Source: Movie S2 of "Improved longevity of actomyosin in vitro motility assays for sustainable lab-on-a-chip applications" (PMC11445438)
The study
The authors use the in vitro motility assay, in which actin filaments are observed on a surface coated with myosin motor fragments (heavy meromyosin, HMM) in the presence of ATP, and test which factors affect how the assay performs over hours. Proteins are purified from rabbit fast skeletal muscle; no cells are present.

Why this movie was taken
It is one of three recordings (start, 4 h, 8 h) of the same protocol, called a45ii; this one is at 4 h. HMM is adsorbed to a silanized (TMCS) glass coverslip in a conventional flow cell. The assay solution has 45 mM ionic strength and a glucose oxidase-based oxygen scavenger, and is exchanged every 30 min with new actin filaments added. The cell stays on the microscope stage at 24–26 °C. Bright objects are rhodamine-phalloidin-labelled actin filaments; HMM is not visible. Single panel, widefield fluorescence, 63x objective, about 5 frames per second, shown in real time (100 frames, about 20 s). Field 123 x 123 µm.

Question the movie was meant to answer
What do the actin filaments do on the HMM surface at this time point, how many move, and how fast?

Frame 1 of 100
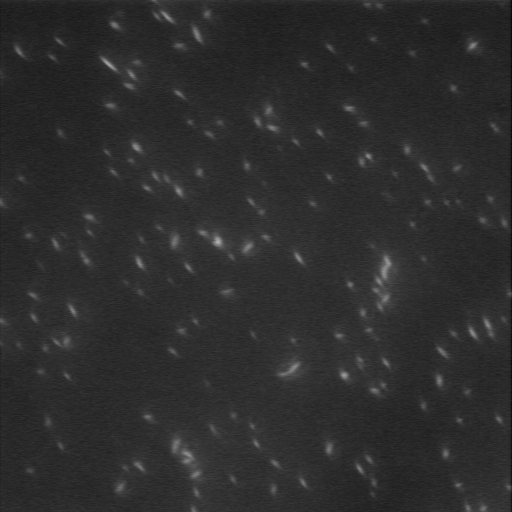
This is a reconstituted piece of muscle contraction: rabbit HMM heads, unseen on the silanized glass, bind rhodamine-phalloidin actin filaments, and each ATP cycle lets a head attach, swing and release. Since actin is polar, heads of any orientation on the glass push a filament the same way, so it normally slides with its pointed end leading. At 45 mM ionic strength, electrostatic attraction helps keep filaments on the surface. Sliding stalls if heads lose activity or hold on in rigor, for example after oxidative damage or when ATP runs low. This recording asks how much motor function survives after hours of use (4 h, if the file order is right), with solution and actin renewed every 30 min.

The surface still captures actin: about 160 filaments are spread across it, most only about 2 µm long, probably fragmented by handling or by motors pulling against stuck points. Many seem to share one diagonal orientation, but compact dots are drawn out along the same diagonal, so blur explains this better than filaments combed by flow. A few brighter clumps and a bent filament about 6 µm long could be bundled, overlapping or locally trapped actin. One frame cannot separate sliding filaments from rigor-bound ones.

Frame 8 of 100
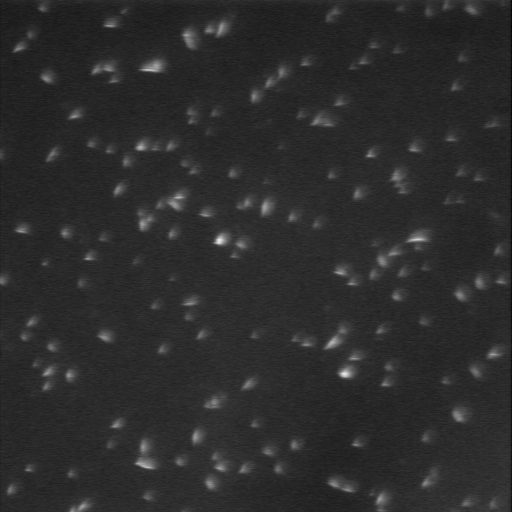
Most of the actin is being actively transported, so after hours of use the HMM still cycles through ATP. Filaments glide smoothly, each on its own heading: the bent filament and the strand leaving the bright cluster go one way, two parallel neighbours run up along the edge of the field, and a filament just beside them heads the opposite way. Flow or stage drift would carry all of them together, so motors must be driving them. Bright filaments cover about 9–12 µm in roughly 1.4 s (6.5–8.5 µm/s), while the typical moving filament makes about 6 µm/s. This argues against a large load of rigor heads, since these would act as brakes.

About a fifth of the actin stays put, including two bright clumps and a pair of short fragments, probably held by inactive heads or bound to the surface.

The shared diagonal elongation was indeed optical: it gives way to uniform fan shapes as focus shifts, so apparent lengths should not be trusted here.

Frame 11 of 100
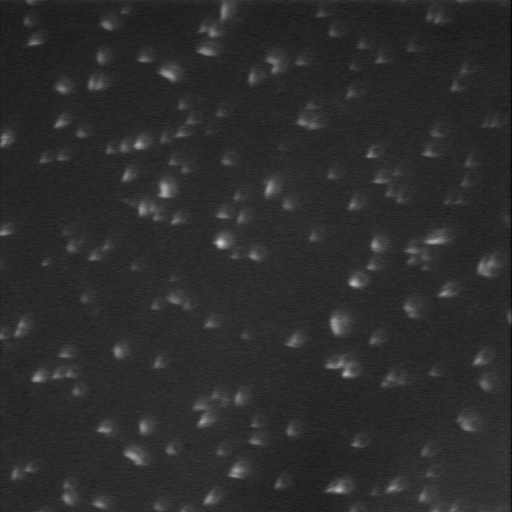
The motors keep transporting most of the actin without a visible pause: over about 0.6 s, readily followed filaments advance roughly 3.5–5 µm in different directions, or about 6–8 µm/s, against about 6 µm/s for the typical filament. That fits the earlier estimate given the blur, so ATP supply and head turnover look steady over this short time.

The immobile fraction holds at just over twenty of some 130 objects, many of them dim short fragments. Near the bright central clump, one filament slides away while the clump and the small fragment below it stay put; elsewhere a filament glides up between two stationary ones. Active and arrested actin lie only micrometres apart, so the failure is probably local, such as a few inactive heads holding a filament or adhesion to exposed silane, rather than regional ATP depletion.

In the upper part, one bright object resolves into two filaments heading apart. They were probably overlapping, though severing cannot be excluded at this focus.

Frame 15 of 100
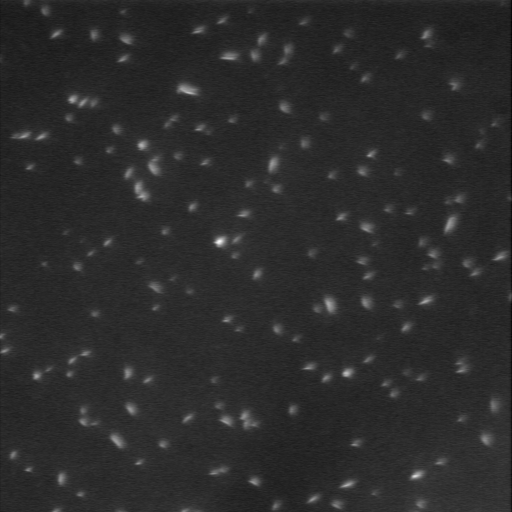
HMM carries individual filaments forward in even steps, frame after frame. A filament above the bright central clump advances about 1.4 µm every 0.2 s, and four others travel 5–6 µm over the 0.8 s in different directions, giving about 6–7.5 µm/s. These are among the faster ones; the typical filament makes about 6 µm/s. Uniform steps argue against frequent transient snagging of these filaments.

Better focus shows that most filaments really are short, roughly 2 µm, with the longest about 5 µm. Since each skeletal HMM head stays bound for only a small part of its cycle, short filaments need many working heads within reach, so active motor density is probably still high.

The longest filament curves as it slides, probably because its leading tip bends thermally before the next head captures it. The central clump and the fragment below it stay fixed while a filament slides down to the clump's flank, again pointing to local anchoring.

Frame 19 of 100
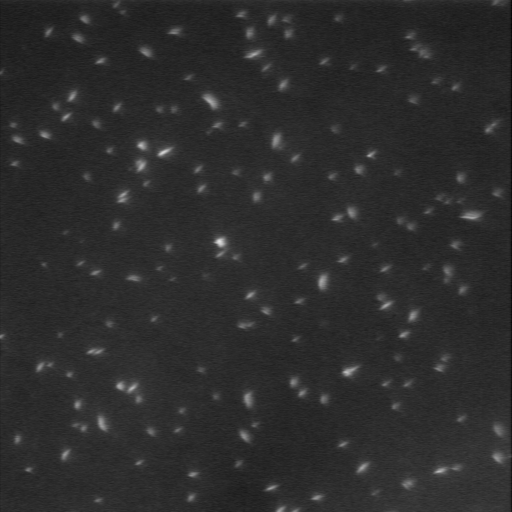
HMM keeps most filaments sliding. The one nearest the bright central clump threads the narrow gap between that clump and the arrested fragment below it, covering about 5 µm in 0.8 s (roughly 6 µm/s) without visibly stopping. The surface there still propels actin, so whatever arrests its neighbours probably acts on those objects individually.

Arrest itself now happens in view: lower right of centre, a short filament slides in and stops, then holds its position. A moving filament can thus be caught in transit, probably by an inactive head or an adhesive spot under it.

Near another fixed spot to the upper left, one filament runs up past it with a second behind, while a neighbour runs down only about 3 µm away. Mixed filament polarity over the same patch of heads explains this two-way traffic. The longest filament bends through its turn, and another near the opposite edge swings from steep to nearly level, its body following the tip.

Close to thirty of about 140 followed objects hold position, mostly dim and short. Short actin has fewer active heads to overcome one inactive head, though adhesion to silane remains possible.

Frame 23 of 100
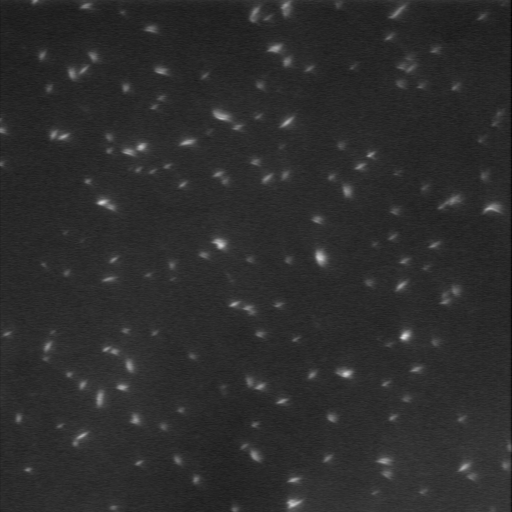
HMM continues to propel most of the actin at a steady speed: three readily followed bright filaments cover about 5–6 µm in 0.8 s (6.4–7.7 µm/s) without a visible pause, against about 6 µm/s for the typical filament. The bent filament near the top swings from steep to nearly level, its body following the tip, and advances about 4 µm net because its path curves.

The small arrested fragment below the central clump is released. It had held its place for about 4 s, and just after the passing filament clears it, it glides off the other way at about 4 µm/s. The passing filament may have helped free it, though one example proves little. Capture also occurs: toward the upper left, a short filament sliding freely stops and stays. Arrest is therefore a state that filaments enter and leave.

Lower right of centre, a moving filament runs onto the recently caught fragment, and their summed fluorescence looks like a bright clump. The central clump starts to change shape only at the very end. Nearly thirty other objects, mostly dim and short, still hold position.

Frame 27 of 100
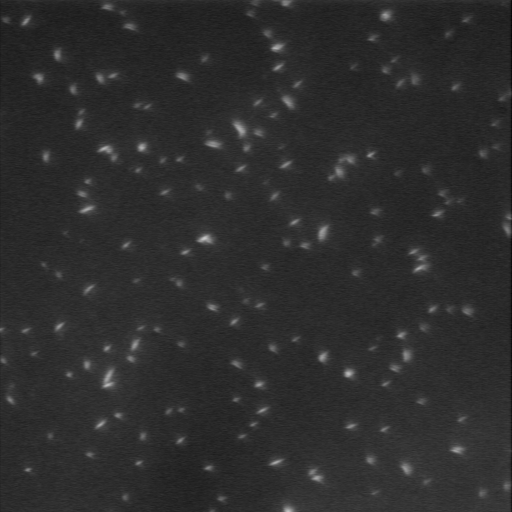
The central clump lets go. After holding its place for about 4.5 s it unfolds into a single filament about 5 µm long and slides off, about 3.5 µm net in this interval. The clump was therefore probably one filament pinned near its front and folded up by working heads behind, rather than a firm aggregate; in simulations, motors bend and rotate a filament pinned at one end in much this way (PMC12056559).

The reverse happens near the upper right edge. A long filament slides in, its front stops, and its rear keeps coming until it is a compact bright spot: a tip has probably been caught by an inactive or slow-releasing head while the rest is still driven.

Elsewhere HMM works at undiminished speed. Near the upper centre, a long filament turns from nearly level to steep as its body follows its tip, covering about 5–6 µm in 0.8 s (roughly 7 µm/s), and the bright object right of the former clump advances about 6 µm. Farther right, another clump separates into two pieces, one gliding away, as expected of crossing filaments. Lower right of centre, the filament that ran onto a stationary fragment leaves again, and the fragment remains. Nearly thirty objects keep their positions.

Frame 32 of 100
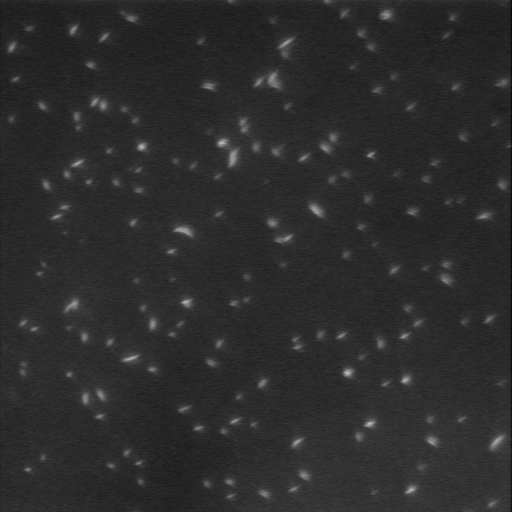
HMM keeps up its pace while more filaments are caught. The bright filament above and right of the former clump, one near the left side and the bright one right of centre each slide about 6–7 µm in 1 s, without a clear pause. As the first moves down, a short filament goes up past it. They briefly merge and then separate, so opposing traffic does not stop either.

The freed central filament, about 5 µm long, first bunches slightly and then moves on, 5–6 µm in all, opening into an arc with its body following a turning tip. Its upper neighbour fares differently: it advances about 2 µm, its front stops, its body draws up into a compact bright spot, and the spot stays put. Toward the lower right, another filament does the same at the end of the interval. Both look like tips caught by an inactive or slow-releasing head while heads behind keep pushing.

The cluster right of centre disperses as two filaments glide off together, leaving a short fragment at its lower edge. About thirty objects remain fixed. The bright, compact ones among them need not be aggregates; some at least are single filaments folded up behind a held tip.

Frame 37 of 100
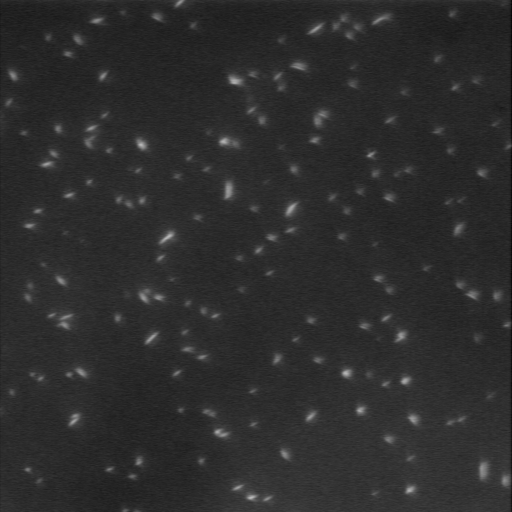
HMM still drives most filaments at full speed, though not evenly. A steep filament passing the bright fixed spot and one gliding toward the upper edge each cover about 8 µm in 1 s, while the filament right of centre turns a full arch at about 7 µm/s along its path, so bending need not slow transport.

The filament freed from the central clump contrasts with these: it advances only about 4–5 µm, less towards the end. An inactive head dragging on it, or crossing actin, could explain this. The short fragment below it barely moves for 0.6 s, then slides off at roughly 6 µm/s, which looks like release from a weak anchor, though a tight turn could look similar.

Toward the lower left, two filaments converge, briefly resemble one clump, then run side by side. Filaments also run onto two fixed bright spots without dislodging them. About thirty objects stay put, but right of the upper centre a short fragment that had not moved since the start slides away, so even long-held actin can be released.

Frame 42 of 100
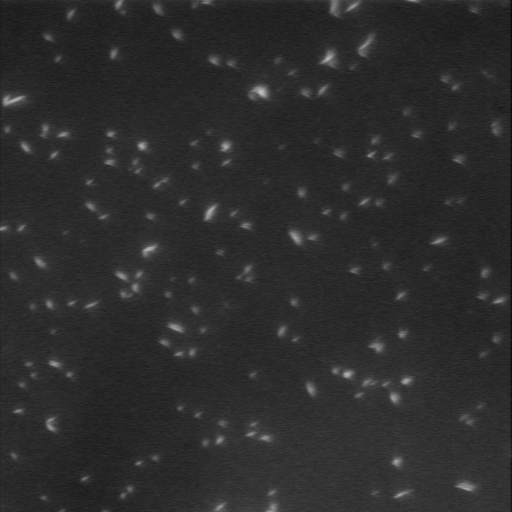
HMM still drives most filaments at about 6 µm/s, the brighter ones near 7. Three bright filaments, two near the centre and one toward the lower right corner, each cover about 7 µm in 1 s; the last swings from steep to nearly level without slowing.

The filament freed from the central clump keeps lagging, covering only about 5 µm, while the short one below it runs ahead at 6–7 µm/s. With neighbouring heads working well, the drag is probably on that filament itself, perhaps from a few slow-releasing heads, although its wavering body means net displacement understates its path.

Release continues. Near the upper right edge, the long filament that had been folded up behind its held front for about 2 s straightens and slides away. At lower left, a short one fixed since the start, about 7.5 s, also leaves. Neither anchor was permanent, as expected of a head that eventually lets go.

Summed fluorescence again mimics aggregation. Near the upper centre, filaments converge into a new bright spot, while a compact object at lower right splits into two gliding pieces, probably a crossing. At least four bright compact objects and many dim fragments stay put, and a short filament slides off one of those without moving it.

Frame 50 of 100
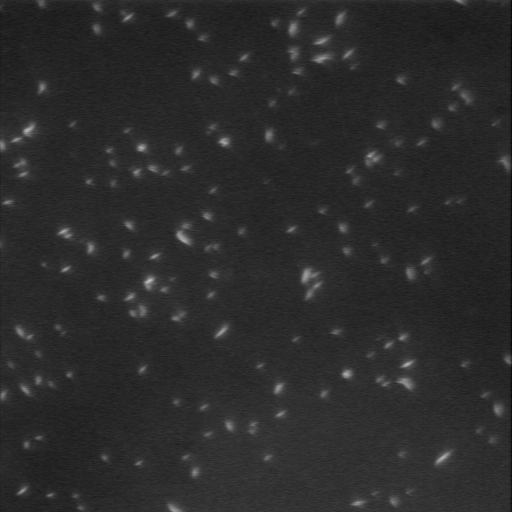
HMM keeps moving most filaments at about 6 µm/s, the brighter ones near 7, and sharp turns barely slow them. Over 1.6 s the bright filament near the lower right corner goes from nearly level to climbing back the other way, and one right of centre bends from sideways to downward; each travels about 11 µm along its path. As each body follows its tip, successive heads probably capture and propel it along the new route.

The slow filament freed from the central clump, now left of centre, swings steep and advances only about 8 µm, roughly 5 µm/s. Persistent slowness suits continuing drag from slow-releasing heads better than one catch and release, though its curved body and crossing actin hide some of its path.

The bright spot near the upper centre separates within about 0.6 s into short gliding filaments, so it was an overlap. The bright object at lower right is different: one filament was seen to stop and fold up there, and after about 3.5 s it opens into a curved filament beside a dim fragment that stays. This looks like release of a held tip, shortly after several other filaments crowded past. Three other bright objects and many dim fragments stay fixed.

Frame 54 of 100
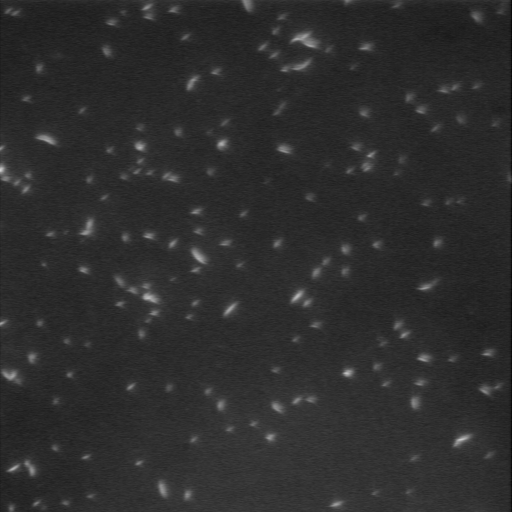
HMM still drives most filaments at about 6 µm/s and the brighter ones near 7: the one near the lower right corner covers about 6 µm in 0.8 s. Toward the upper left, a filament turns through a hook from steep to nearly level, covering about 5 µm along its path.

Left of centre, a bright filament makes about 5.5 µm (nearly 7 µm/s), but it is a neighbour of the slow one. The slow one itself pushes into a group of short filaments and gains only about 4 µm, so its drag persists.

At lower right, the filament that had unfolded slides off at about 6 µm/s, leaving the dim fragment behind, which confirms that it had been held and is still competent to move. Toward the upper left, a short filament caught about 7 s ago also starts to leave.

Crossings still leave filaments moving. The group right of centre opens into two filaments going down and two going up. Near the upper centre, two filaments merge into a bright spot for about one frame, then reappear as elongated shapes, so their fluorescence had simply summed. Three bright objects and about twenty dim fragments have not moved.

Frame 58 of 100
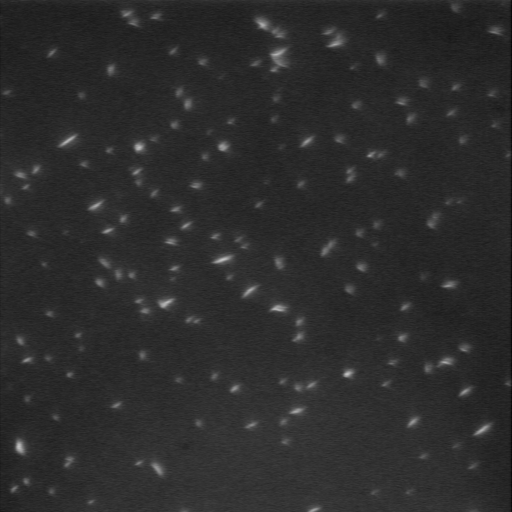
HMM keeps most actin sliding at about 6 µm/s, the brighter filaments near 7, including through turns. The long filament left of centre rotates from steep to slightly climbing the other way while advancing about 6 µm in 0.8 s. A neighbour nearer the centre covers about 6 µm, and another swings from steep to level without slowing.

Speed is not uniform: the bright filament below and to the left, the one freed from the central clump, bends sharply and advances only about 4 µm net. Part of this is its curved path, but it has now been slower than its neighbours for several seconds on different patches of surface. The drag may therefore belong to the filament rather than to one place on the glass.

At lower left, two converging filaments first form an inverted V, then travel on as one bright body. They probably run side by side with the same polarity, since both keep going the same way.

A short filament slides about 5 µm to just above a dim fragment that never moves. That fragment, many others like it and three bright objects stay anchored beside working heads.

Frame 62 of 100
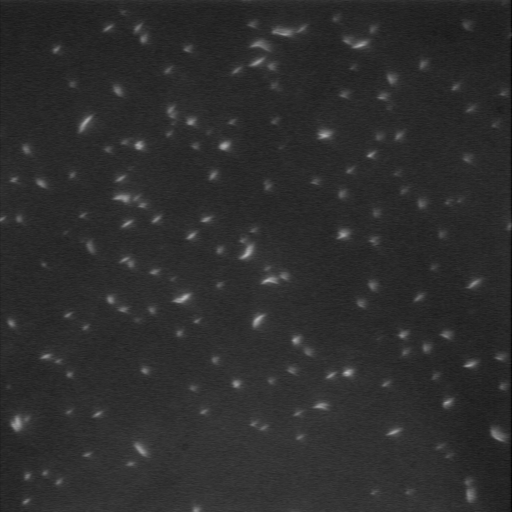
HMM still drives most filaments at about 6 µm/s, the brighter ones near 7: the long filament left of centre covers about 6 µm in 0.8 s while its body swings from nearly level to steep. Just below it, two filaments pass on opposite headings, each covering 5–6 µm.

The bright filament farther left, slow since it left the central clump, again makes only about 4 µm (5 µm/s), now on a nearly straight path. A curved route therefore explains less, and lasting drag from slow-releasing heads becomes likelier.

Near the upper centre, two filaments merge, form an X and separate without stopping. Lower and to the left of that crossing, another filament slides in, stops and becomes a compact bright spot, which looks like a new capture. Right of centre, two others meet over a dim fixed fragment in a new bright spot, probably another overlap. Farther left, a dim fragment emerges behind a gliding filament and creeps the other way; a severed piece would keep its parent's polarity and heading, so it was probably crossing.

The paired filaments at lower left fork at their leading end, so they may be starting to part. Three longer-held bright objects and many dim fragments stay anchored.

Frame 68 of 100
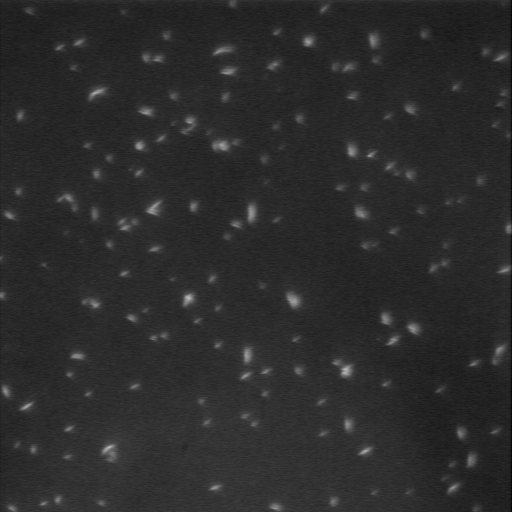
HMM keeps most actin gliding, but one filament now loses almost all its forward motion. The filament left of centre steps upward by about 1.5 µm every 0.2 s (nearly 8 µm/s), and two near the upper centre slide side by side at roughly 6–8 µm/s. The slow bright filament farther left, once held as the central clump, contracts from elongated to compact and advances only about 1.5 µm in 1.2 s. Its tip was probably caught by a slow-releasing or inactive head while working heads folded the rest up behind, although a very tight turn could look similar.

Other actin escapes: toward the upper left, a short fragment fixed since the start slides away, so holding and release go on side by side.

Two short filaments pass in opposite directions within about 1 µm of each other and keep going, so that surface is active.

The lower-left pair has parted, with its members now about 6 µm apart, so sharing a path was temporary rather than stable bundling. A short filament climbs onto one of the three long-fixed bright objects without dislodging it; these and many dim fragments remain anchored.

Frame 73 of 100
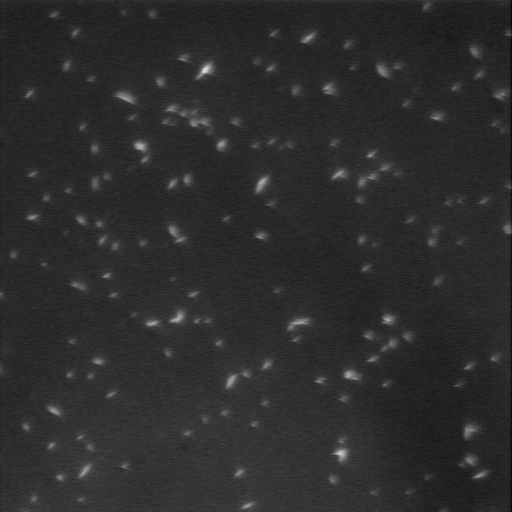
HMM keeps most filaments gliding, and the bright one that had nearly halted moves again: it extends from its compact form and travels about 5 µm in 1 s. That favours temporary capture by a slow-releasing head, or a tight turn, over permanent arrest. It remains slower than the filament left of centre, which covers nearly 8 µm while swinging from vertical to tilted.

A V-shaped object farther left opens into two filaments that diverge at 6–7 µm/s, one up and one down, as expected if opposite polarities had overlapped. Near the upper centre, the side-by-side pair converges into one bright crossing.

Just below, a filament leaves a fixed bright object and joins at least six short ones crowded within about 10 µm. Most of those I can follow keep advancing, so this is mainly dense traffic rather than aggregation, but one compact bright member, caught about 2 s earlier, holds its place while the others pass over it. The bright object below stays put, as do another to its left and many dim fragments, so anchoring persists beside working heads.

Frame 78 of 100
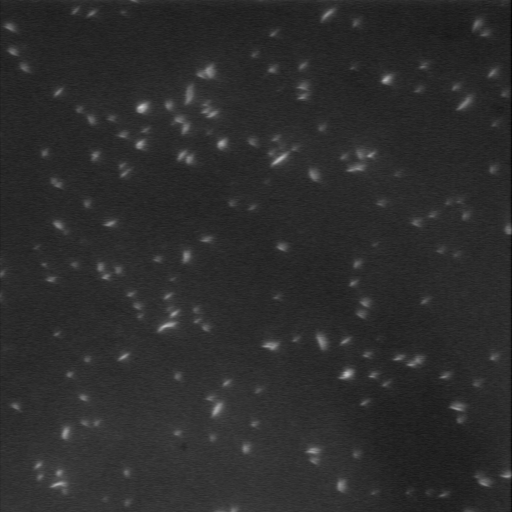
HMM keeps propelling most actin at about 6 µm/s: the filament just left of the upper centre is faster, covering about 7 µm in 1 s, and one to its right swings through an arch at a similar pace.

Two filaments are caught. One at upper left slows progressively while contracting from elongated to compact, moving barely 0.5 µm in the last 0.4 s. Toward the upper right, another runs down, its front stops, and its body draws up behind it into a compact spot that stays put. In each case a slow-releasing or inactive head probably caught the front while heads behind kept pushing, though a tight turn remains possible for the first.

The bright crossing near the upper centre releases a filament that slides about 7 µm downward, and the crowd below thins into smaller groups, supporting traffic rather than aggregation. A bright cluster toward the lower right also disperses into separate gliding filaments. Conversely, two short filaments below centre converge into one bright object beside a dim fragment that never moves. Several bright objects and many dim fragments remain anchored.

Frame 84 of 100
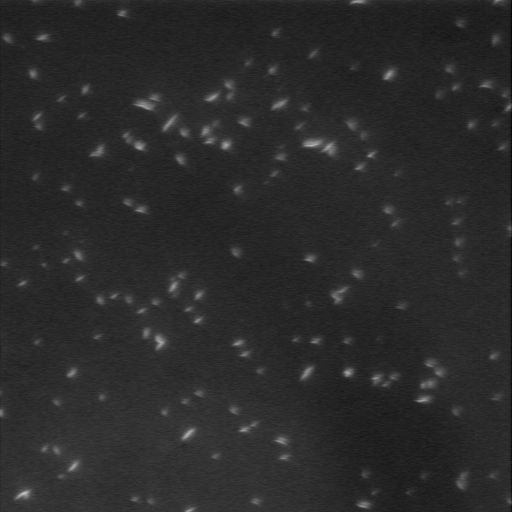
HMM keeps most actin sliding at about 6 µm/s, the bright filaments faster. One below centre runs nearly straight for about 9 µm in 1.2 s. The long steep one at upper left of centre advances about 8 µm, and another swings its lean from one side to the other over a similar distance.

The filament caught at upper left stretches out again and creeps only about 2 µm in 0.8 s before meeting a shorter one. An elongated object emerges from the overlap, which suggests recovery from a weak hold or tight turn, but the two may have been swapped. The one caught toward the upper right stays folded and held. In the thinning crowd near the upper centre, the compact object that had held its place for about 3 s opens and slides away.

Near the upper centre, two bright filaments and a short one converge, probably by chance. Below them, two dim pieces merge at only about 3–5 µm/s, perhaps because short actin engages fewer heads.

The bright object below centre comes apart into two filaments heading the same way, so neither was captured by the fixed fragment beside it. Many dim fragments and at least two long-held bright objects remain anchored.

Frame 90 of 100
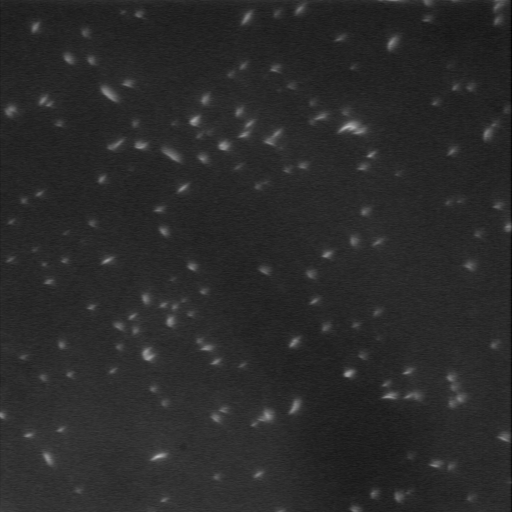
HMM keeps most filaments sliding at about 6 µm/s, the bright ones near 7. The steep one left of the upper centre bends into a bow and comes out leaning the other way, covering about 9 µm in 1.2 s, and a bright one below centre runs about 8 µm. The elongated filament at upper left, if it is the one that crept before, now covers about 9 µm while turning from nearly level to steep, so any hold on it was temporary.

Holding and release go on. Toward the upper right, the filament held folded for about 2 s extends and slides off at over 6 µm/s. Near the upper centre, a filament stops and folds up almost exactly where another had been held until a few seconds ago, which points to a sticky spot on the surface itself, such as one inactive head.

The two bright filaments that converged near the upper centre travel on together for about 8 µm, so they probably share polarity.

Below them, one compact object splits into two dim fragments moving in different directions at only 4–5 µm/s, probably a crossing, and another dim fragment creeps at about 3 µm/s. Fewer engaged heads or partial adhesion could slow such short actin. At least three bright objects and many dim fragments remain anchored.

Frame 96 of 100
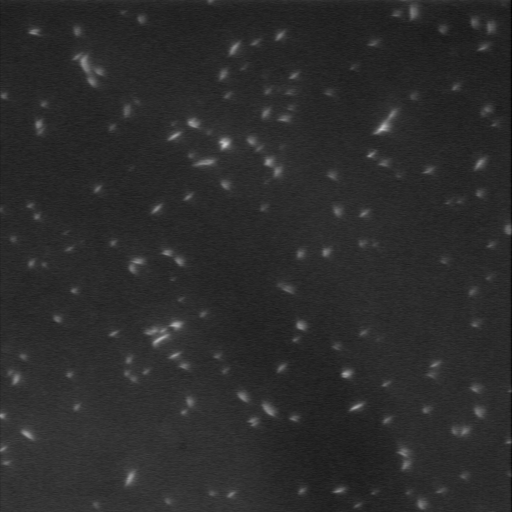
A filament held for the whole recording so far lets go. The bright compact object at upper left, fixed for about 18 s, opens into a filament and slides away at about 7 µm/s. It had therefore probably been one intact, drivable filament pinned at a point, rather than an inert aggregate, and even a very long hold can end.

HMM keeps driving most actin at about 6 µm/s, the bright filaments near 7, right through turns. The long filament left of the upper centre slides about 8 µm in 1.2 s while tilting through level, and the one near the lower left goes from nearly level to steep over a similar distance. The paired filaments farther right also keep moving and turn together, supporting shared polarity.

Below the first filament, two others meet head-on, fuse into one bright spot for about a frame, then separate on their original headings at about 6–7 µm/s, so opposite polarities pass without blocking. At upper left, several filaments converge around a long one; this is probably chance traffic.

A dim piece slides away from a dim fragment that stays put, at only about 4–5 µm/s. At least three bright objects remain anchored, including the recently caught one near the upper centre; a short filament runs onto one without shifting it. The motors show no decline across this recording.

